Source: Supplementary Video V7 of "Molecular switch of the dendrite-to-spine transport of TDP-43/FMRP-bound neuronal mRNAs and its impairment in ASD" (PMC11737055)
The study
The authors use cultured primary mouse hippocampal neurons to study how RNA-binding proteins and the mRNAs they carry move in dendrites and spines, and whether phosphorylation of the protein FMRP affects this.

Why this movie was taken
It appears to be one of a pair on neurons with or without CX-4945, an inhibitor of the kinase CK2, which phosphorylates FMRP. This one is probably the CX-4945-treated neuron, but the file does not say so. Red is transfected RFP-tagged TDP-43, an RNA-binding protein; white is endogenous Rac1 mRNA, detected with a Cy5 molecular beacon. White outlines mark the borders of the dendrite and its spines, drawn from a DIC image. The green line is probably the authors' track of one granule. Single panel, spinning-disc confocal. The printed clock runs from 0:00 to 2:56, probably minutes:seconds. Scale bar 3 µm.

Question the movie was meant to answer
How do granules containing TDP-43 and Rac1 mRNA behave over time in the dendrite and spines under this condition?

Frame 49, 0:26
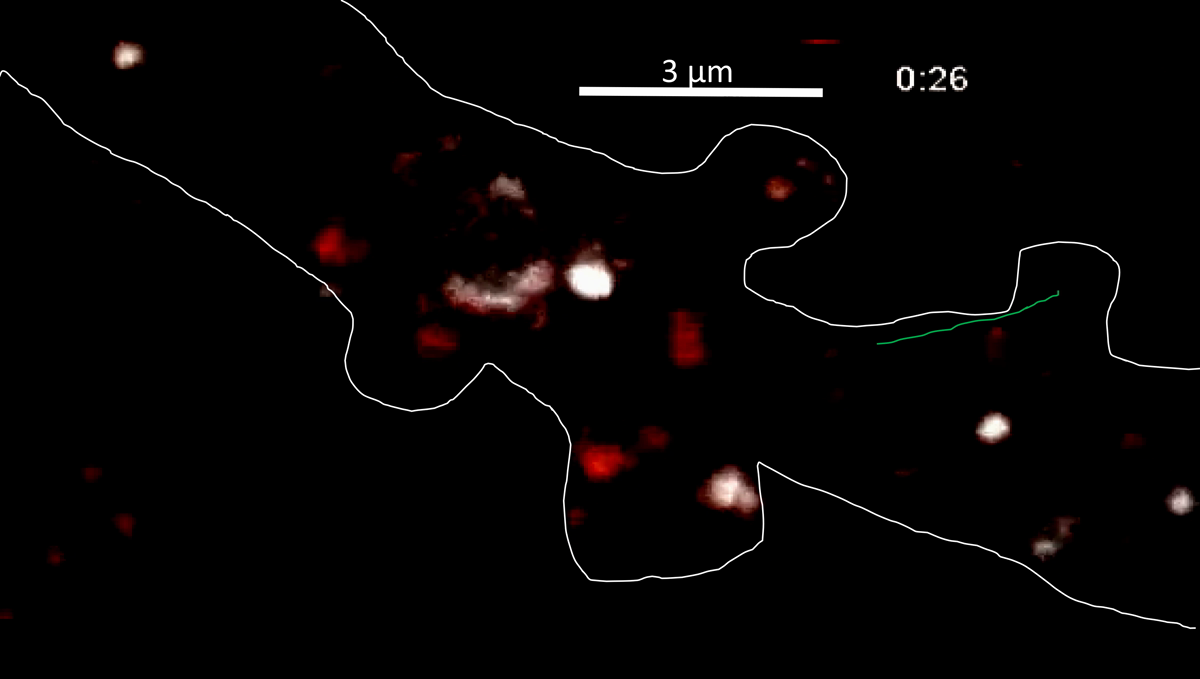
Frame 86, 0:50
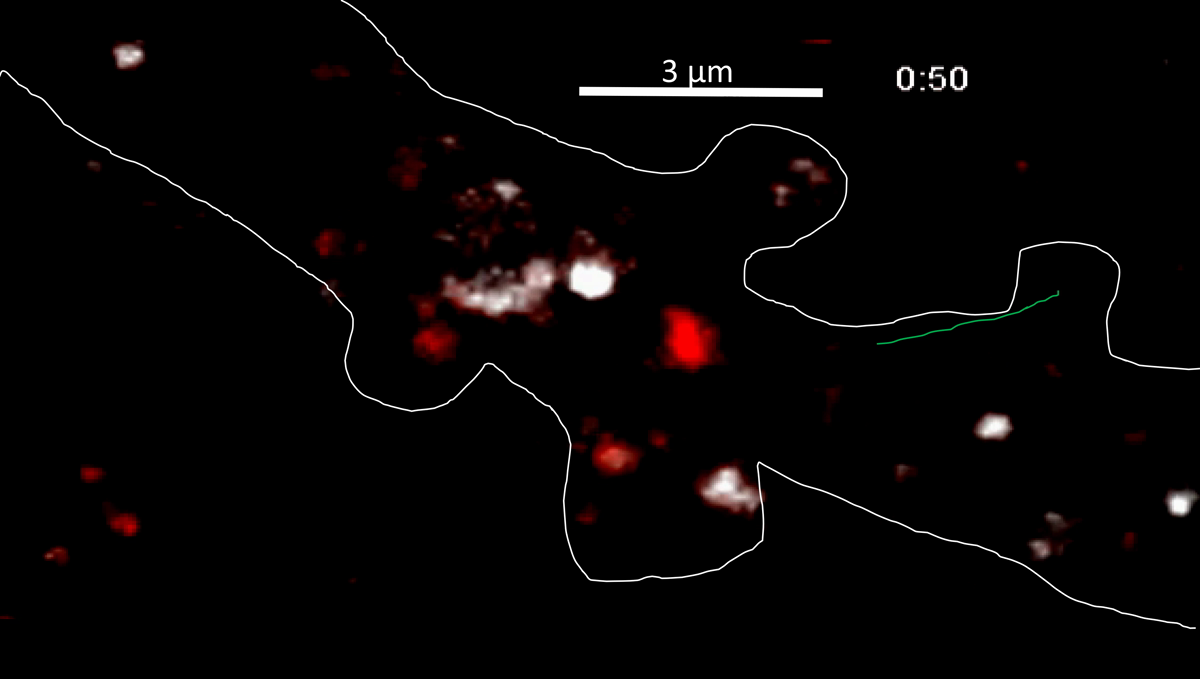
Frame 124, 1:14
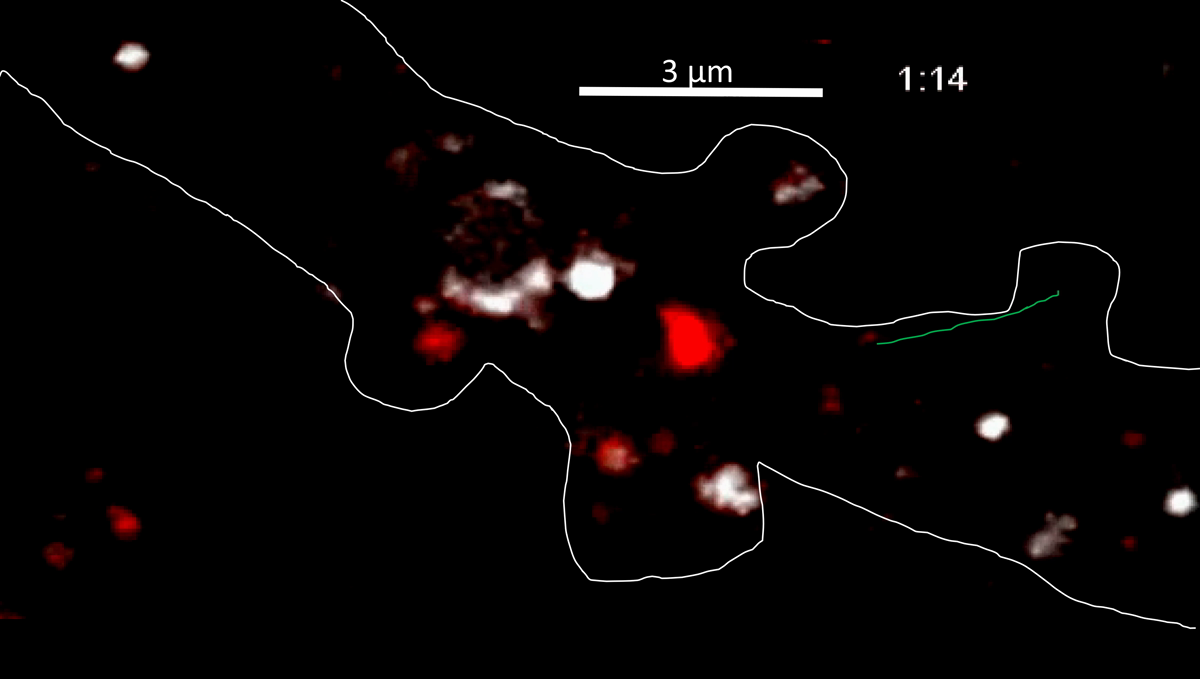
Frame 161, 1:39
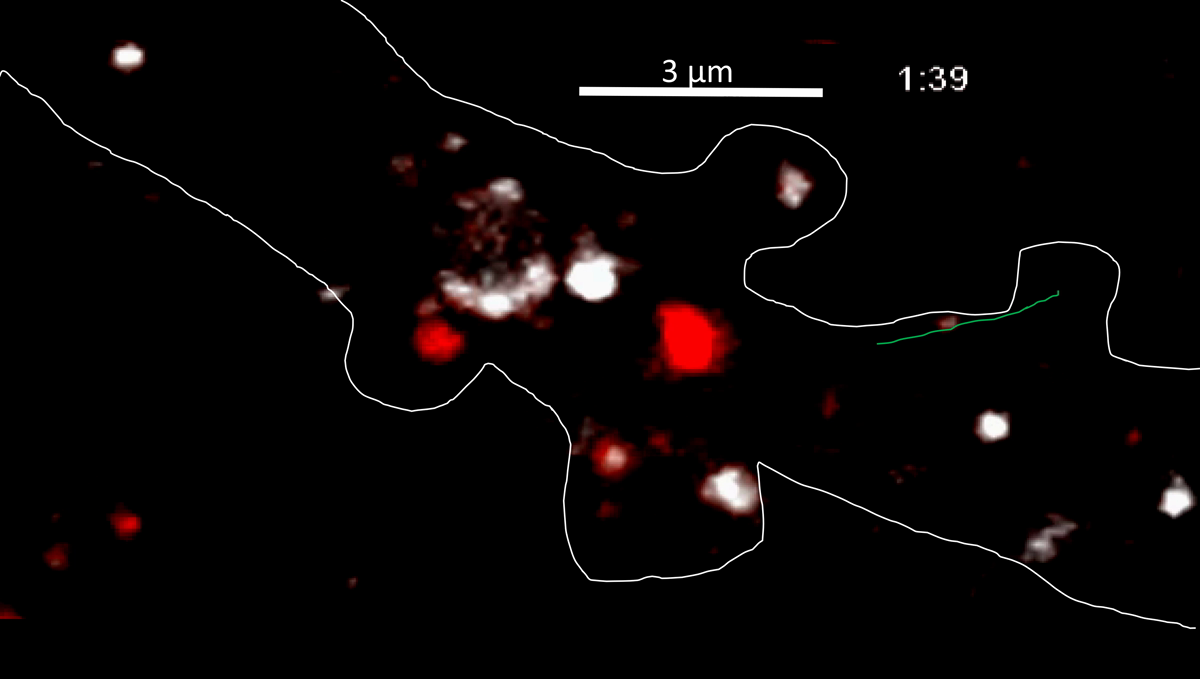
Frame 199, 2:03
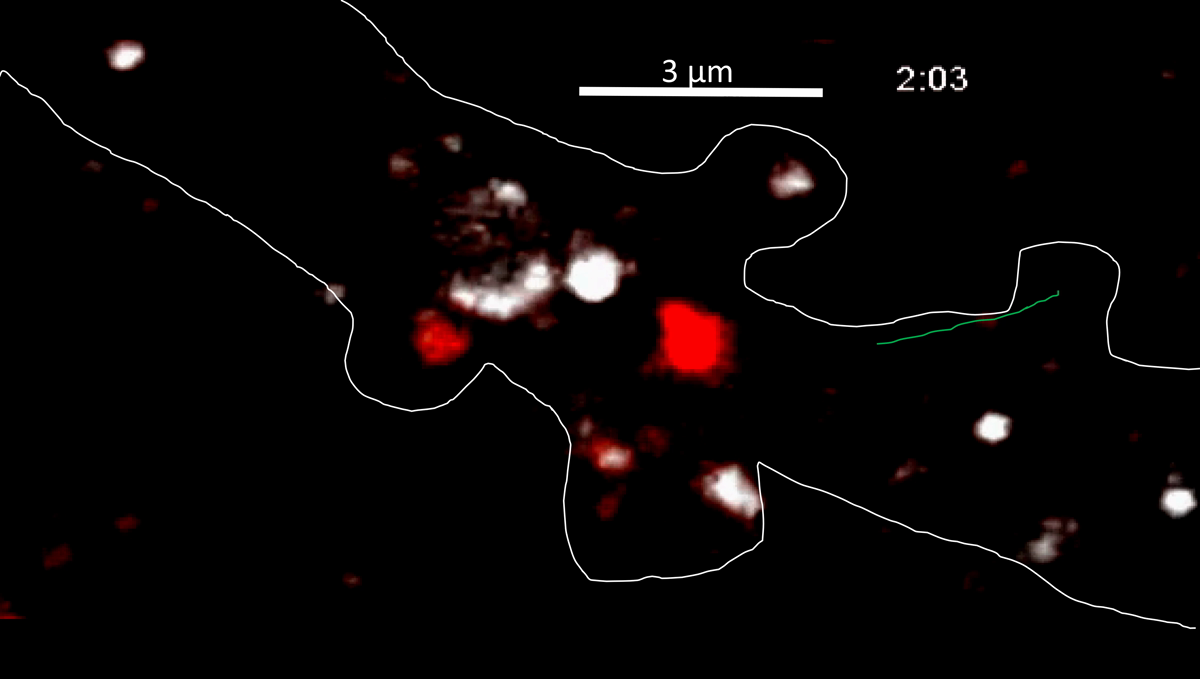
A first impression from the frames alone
A Rac1-poor TDP-43 body appears at one fixed site, grows, stays angular and stops growing. Frames: a faint patch is detectable by frame 32, is blocky by 49-64, strengthens until about 176, and keeps an angular outline with a small tail on one side. No Rac1 mRNA is detectable in it and no particle is seen joining it. Knowledge: TDP-43 can form condensates and aggregates, and a relaxed liquid droplet tends to be round. Inference: in-place growth without rounding suggests recruitment of soluble protein into a gel-like or membrane-confined body. CK2 is reported to phosphorylate TDP-43 itself, so a kinase inhibitor, if present, could act here directly and not only through FMRP. Rising into focus, display saturation, or a rapid arrival between time points (the printed clock suggests about 4 s spacing) remain possible.

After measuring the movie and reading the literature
Red patch brightens in place; growth not shown
In one drug-treated neuron, a patch of red signal labelled as the protein TDP-43 brightens at one fixed spot over about a minute and a half, but faint signal was probably there from the start and red patches also brighten in the one untreated neuron shown, so the movie does not establish that a new protein body grows.

What cannot be tested comes first: there is no z-stack, raw intensity, single-laser control or FRAP, so why the patch brightens, and whether its red is all TDP-43, stay untested. The count is one body in one CX-4945 neuron.

That patch does brighten in place, without detectable Rac1 mRNA. Displayed red rises from zero at frames 12-23 to a plateau near frames 180-250, then falls about 15%. The centre hardly moves, nothing is seen joining it, and the rest of the red rises only 1.3-fold. The first reader saw something real in the file.

The reading as a new, growing, gel-like body is not supported. Faint signal was probably there from the start: the first frame, rendered 1.85 times brighter and slightly displaced, holds a faint red patch at the later centre once registered on the mRNA channel. Much of the area increase is display: area over threshold rises 4.3-fold between frames 54 and 217, while fitted width rises 15-27%, and the patch is clipped from frame 85. Early angularity is blocky compressed signal; later shapes are mildly non-round.

Some measurements point the other way. Before clipping, half-maximum area grows 1.3-fold from frame 54 to 79 and 1.8-fold from frame 48. The body does not narrow as it brightens, neighbours do not brighten in step, and autofocus was on. Real accumulation therefore keeps about 25%.

In the one mock movie, red-only spine bodies also rise in place to saturation, so one movie per condition gives no support for a drug effect. The match is imperfect: the mock rise is field-wide, about 24-fold, and only 1 of 4 other RFP-TDP-43 movies shows it clearly. In the CX-4945 movie, other red objects come and go, one outside the dendrite outline. I infer, at about 55%, a pre-existing body entering the optical section or changing brightness.

The identity of the red is also open. These neurons carried GFP-actin and lasers fired simultaneously. The GFP-actin panel, Fig. S9B, appears by eye to show the mock dendrite with the same blobs as its red channel. Crosstalk, autofluorescence, co-accumulation or a mis-coloured panel could explain that; it was not registered and says nothing direct about V7.

The passages and figures opened do not discuss the body. Authors state that CX-4945 left phosphorylated TDP-43 unchanged, data not shown, and CKII promotes TDP-43 polymerisation in vitro. The nearest opened work shows exchange of axonal TDP-43 granules with the soluble pool.

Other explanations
(1) Genuine local accumulation of RFP-TDP-43 in a fixed Rac1-poor body, about 25%. For: smooth saturating rise over about 80 s, not global gain; some broadening before clipping; neighbours not in step. Against: faint signal at time zero; clipped display; no independent label.
(2) Where the signal comes from, separate from why it rises: crosstalk, broad-spectrum or autofluorescent material, or GFP-derived red, about 25% and able to combine with the others. For: GFP-actin co-transfected, two or three lasers fired simultaneously, and the GFP-actin panel Fig. S9B appears by eye to be the V6 dendrite with the same blobs as V6 red. Against: visual match only, as figures are not in the sandbox for registration; it concerns V6, not V7; true co-accumulation or a mis-coloured panel is possible. GFP-to-red photoconversion is only a recalled lead.
(3) An intact body arriving between time points, about 10%. Against: gradual rise over about 20 time points at one place.
(4) CX-4945 acting directly on TDP-43, under 5%. Against: red bodies also rise in the 1 mock movie; drug present 12 h; authors state pTDP-43 unchanged, data not shown; CKII promotes TDP-43 polymerisation in vitro. One movie per condition cannot test a drug effect on frequency.
(5) Global display scaling alone, under 5%.

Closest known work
Nearest opened: PMC9133736 (passages): TDP-43 RNP granules in axons exchange with the soluble pool by FRAP. Same: granule TDP-43 in live neurons can be fed from the soluble pool. Different: axons, and the passages read do not describe in-place growth of an mRNA-poor dendritic body. What is left as new would only be that growth, which this movie does not establish. PMC11737055 (source, opened): same movie, reports transport only. PMC3942448 (passages): CKII promotes TDP-43 filaments in vitro, opposite in direction to an inhibitor-induced body. Abstract only: PMC9016352 (CK1-delta hyperphosphorylation suppresses condensation), PMC11109982 (nuclear TDP-43 condensation in vivo), PMC7681104 (postsynaptic TDP-43 mRNP granules).

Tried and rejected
Global gain as sole cause: rejected, other red rose 1.3x while the body rose from 0. Particle fusion: none seen at a threshold of 18, at about 4 s spacing. Repeated or spliced frames: the picture updates about every 6 file frames, and frames 1-11 are a shifted, brighter rendering of the first time point. Rescaling saturated late frames to early ones gave unstable parameters. White-granule width as a focus gauge: inconclusive because of clipping. The sustained-appearance detector finds the body in V7 (positive control) plus two smaller blobs there, 19 in V6, none in V3/V4, two in V5 and one in V2. Registration of Fig. S9B onto V6 could not be run.

